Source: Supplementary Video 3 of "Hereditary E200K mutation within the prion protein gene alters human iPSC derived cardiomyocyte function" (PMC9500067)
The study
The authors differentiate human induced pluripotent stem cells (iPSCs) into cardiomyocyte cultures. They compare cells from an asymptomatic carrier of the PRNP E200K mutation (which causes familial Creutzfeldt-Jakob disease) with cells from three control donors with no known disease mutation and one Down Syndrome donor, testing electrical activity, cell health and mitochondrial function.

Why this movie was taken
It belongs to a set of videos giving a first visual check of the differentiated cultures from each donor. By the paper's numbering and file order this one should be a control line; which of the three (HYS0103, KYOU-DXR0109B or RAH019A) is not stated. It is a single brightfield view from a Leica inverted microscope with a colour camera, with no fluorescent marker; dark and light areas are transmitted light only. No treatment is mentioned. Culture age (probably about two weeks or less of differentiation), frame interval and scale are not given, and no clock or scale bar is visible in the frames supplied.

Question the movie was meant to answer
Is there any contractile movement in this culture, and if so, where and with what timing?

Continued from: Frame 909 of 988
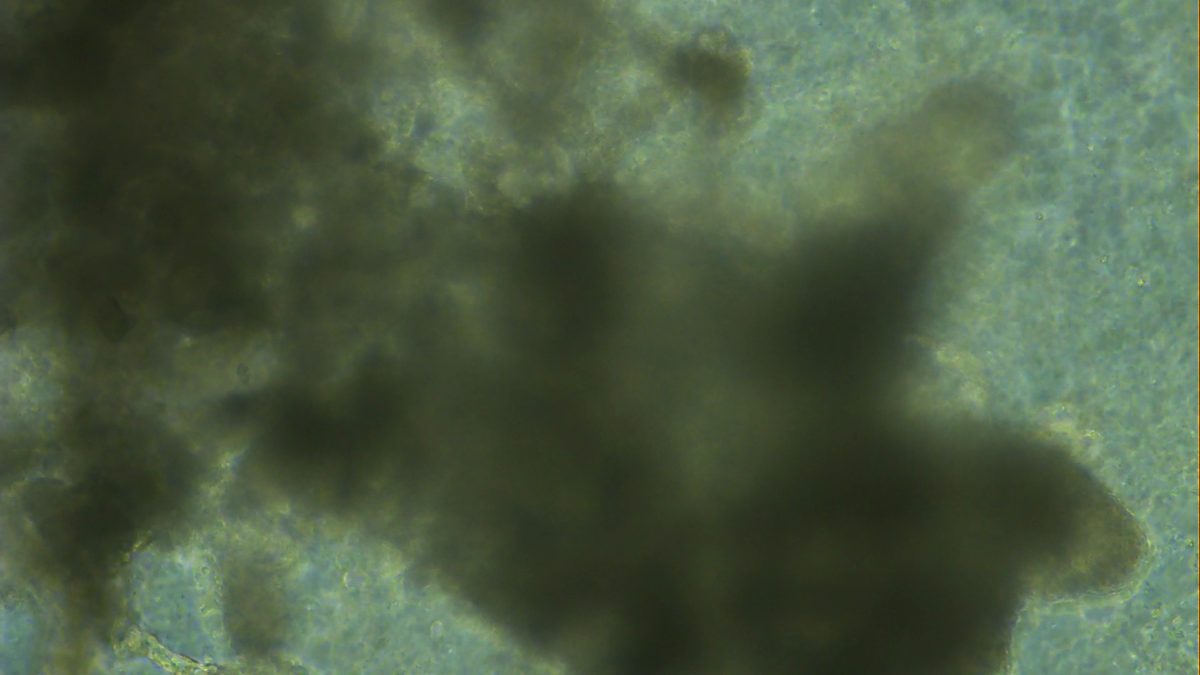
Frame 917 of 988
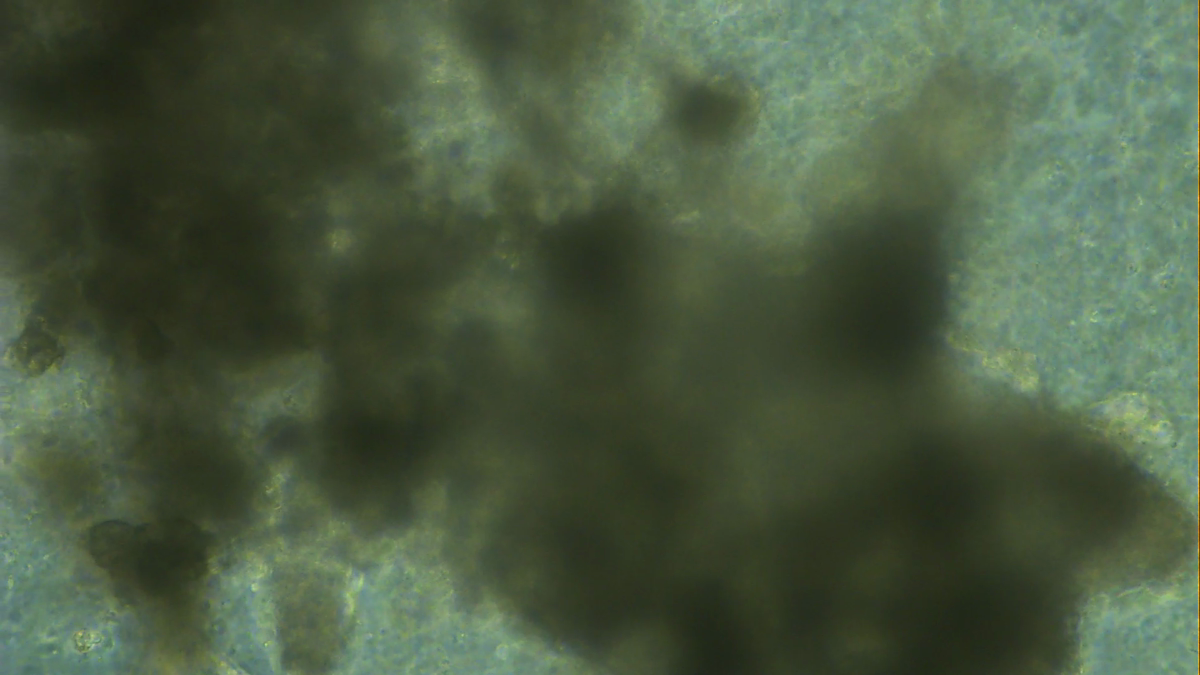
The aggregate passes its contraction peak and relaxes, so the beat is on time: the turn falls between frames 909 and 912, where a 25-frame cycle predicted it. The mass still leans at 912 and is nearly upright by 916, as the lobe reaches the field edge. Mass, lobe, finger, far clump and small isolated clump shift sideways similarly up to 912 while the attached dish cells stay still, so the whole raised layer is moving, probably the slower shared displacement being released with the beat. After that, the far clump and finger recoil fastest, at least as far as the lobe and about twice as far as the large aggregate, while the small clump moves slightly the other way. This unequal return fits calcium removal and elastic recoil of connected tissue.

The far clump moves downward, the lobe outward and slightly up, and the arm's tip slightly back, repeating the swing seen at 865. The far side shows no clear head start in relaxing, so its lead may be specific to contraction. The small clump also moves downward, so it is not the fixed reference I used at 909, and the far-first order is less secure.

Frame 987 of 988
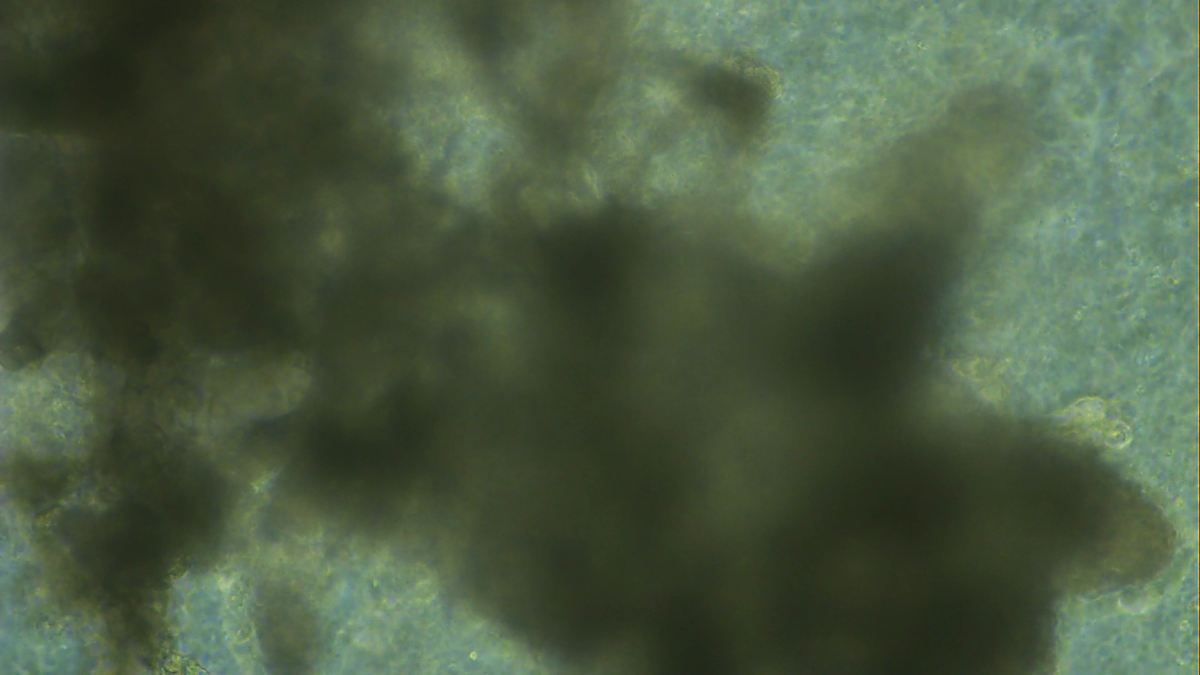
The aggregate contracts twice more, near frames 935 and 960, and is leaning into a third beat as the movie ends at 987, with the lobe and notch cells withdrawn while the arm's tip shifts the opposite way. From the turn near 910, these fall on the 25-frame cycle, so there is no pause. The mass is nearly upright in between, as at 917, 952 and 975.

The finger of rounded cells blurs at 929, 952 and 975 and sharpens at 940 and 964, and sits higher at 952 and 975. Its change once per beat favours tissue movement over refocusing. By 975, about ten frames before the next peak, this looks early for simple slack take-up, which I proposed at 909; a separately timed contracting region is possible.

The culture therefore contracts spontaneously, 39 completed times at about 25 frames per beat with none skipped, probably through coupled cardiomyocytes. A slower displacement of the whole raised tissue, every 45–50 frames or so, runs alongside and makes some beats look stronger. The attached dish cells have stayed still throughout. Where the driving cells lie, and the rate in seconds, remain unknown.

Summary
The culture is a sheet of dish-attached cells with thick aggregates on top, and the aggregates beat spontaneously. Coupled cardiomyocytes probably drive this: known physiology links each action potential to calcium release and myosin pulling on actin, and calcium removal with elastic recoil to relaxation. From the first bend near frames 9–11, the tissue draws in its lobe and tilts its thick mass 39 times, and a further beat is under way at frame 987. Beats come every 25 frames, with intervals varying by less than a frame or so, and none is skipped. Relaxation takes roughly 5–12 frames, often fast then slower. The cells attached to the dish hold their positions throughout, so the microscope does not drift and the motion belongs to the raised tissue. A second, slower movement shifts the whole raised layer back and forth almost as one piece, about every 45–50 frames and less regularly. When it coincides with a beat, that beat looks stronger, as at 84, 134, 359, 409, 583, 633, 809 and 859. Neither growth nor lasting shortening is established.

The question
Yes, this culture contracts, and the movie shows it clearly: parts of the aggregate move by unequal amounts or in different directions and then return, over a base that stays still. The best evidence is frames 283–339, where still dish cells and bending tissue are seen together, and 403–419 and 859–865. When is well answered in frames: one beat per 25, without arrest. The rate in seconds is unknown without a frame interval. Where is answered only partly. Lobe, mass, arm, finger and far clump all move, and the far lower border moves at least as far as the lobe, but moving tissue may be passive and the pull may start outside the view.

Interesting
First, two rhythms seem to act on the same tissue, a regular beat of 25 frames and a slower shared displacement of about 45–50. A second, uncoupled contracting region outside the view could cause the slower one; motion of the medium is an alternative. I am confident that strong and weak beats alternate in bouts and that the shift is not stage drift, less so of the slower rhythm's exact period, and unsure of its cause. True alternation of calcium release, described in other human stem-cell-derived cardiomyocytes under adrenergic stimulation [PMC11666346], would be a rival explanation for the strong and weak beats, but fits less well because the whole layer also shifts between beats. Calcium imaging with motion tracking in a wider field would separate these.

Second, the far clump and finger start to withdraw about ten frames before the peak, a few frames before the mass leans. A separately timed region or delayed mechanical transmission could explain this. Confidence is moderate for the order and low for the cause; the same wide-field calcium imaging would test it.

Third, attached cells beside the mass stay still through every beat. They may be non-muscle cells, or simply too firmly anchored to move. I am sure of the stillness but unsure of identity; staining for troponin T and vimentin, plus traction-force measurement, would address both. Fine strands that span the notch between mass and lobe at 543 could carry force between these parts, but their role is a guess; cutting them by laser during beating would test it.

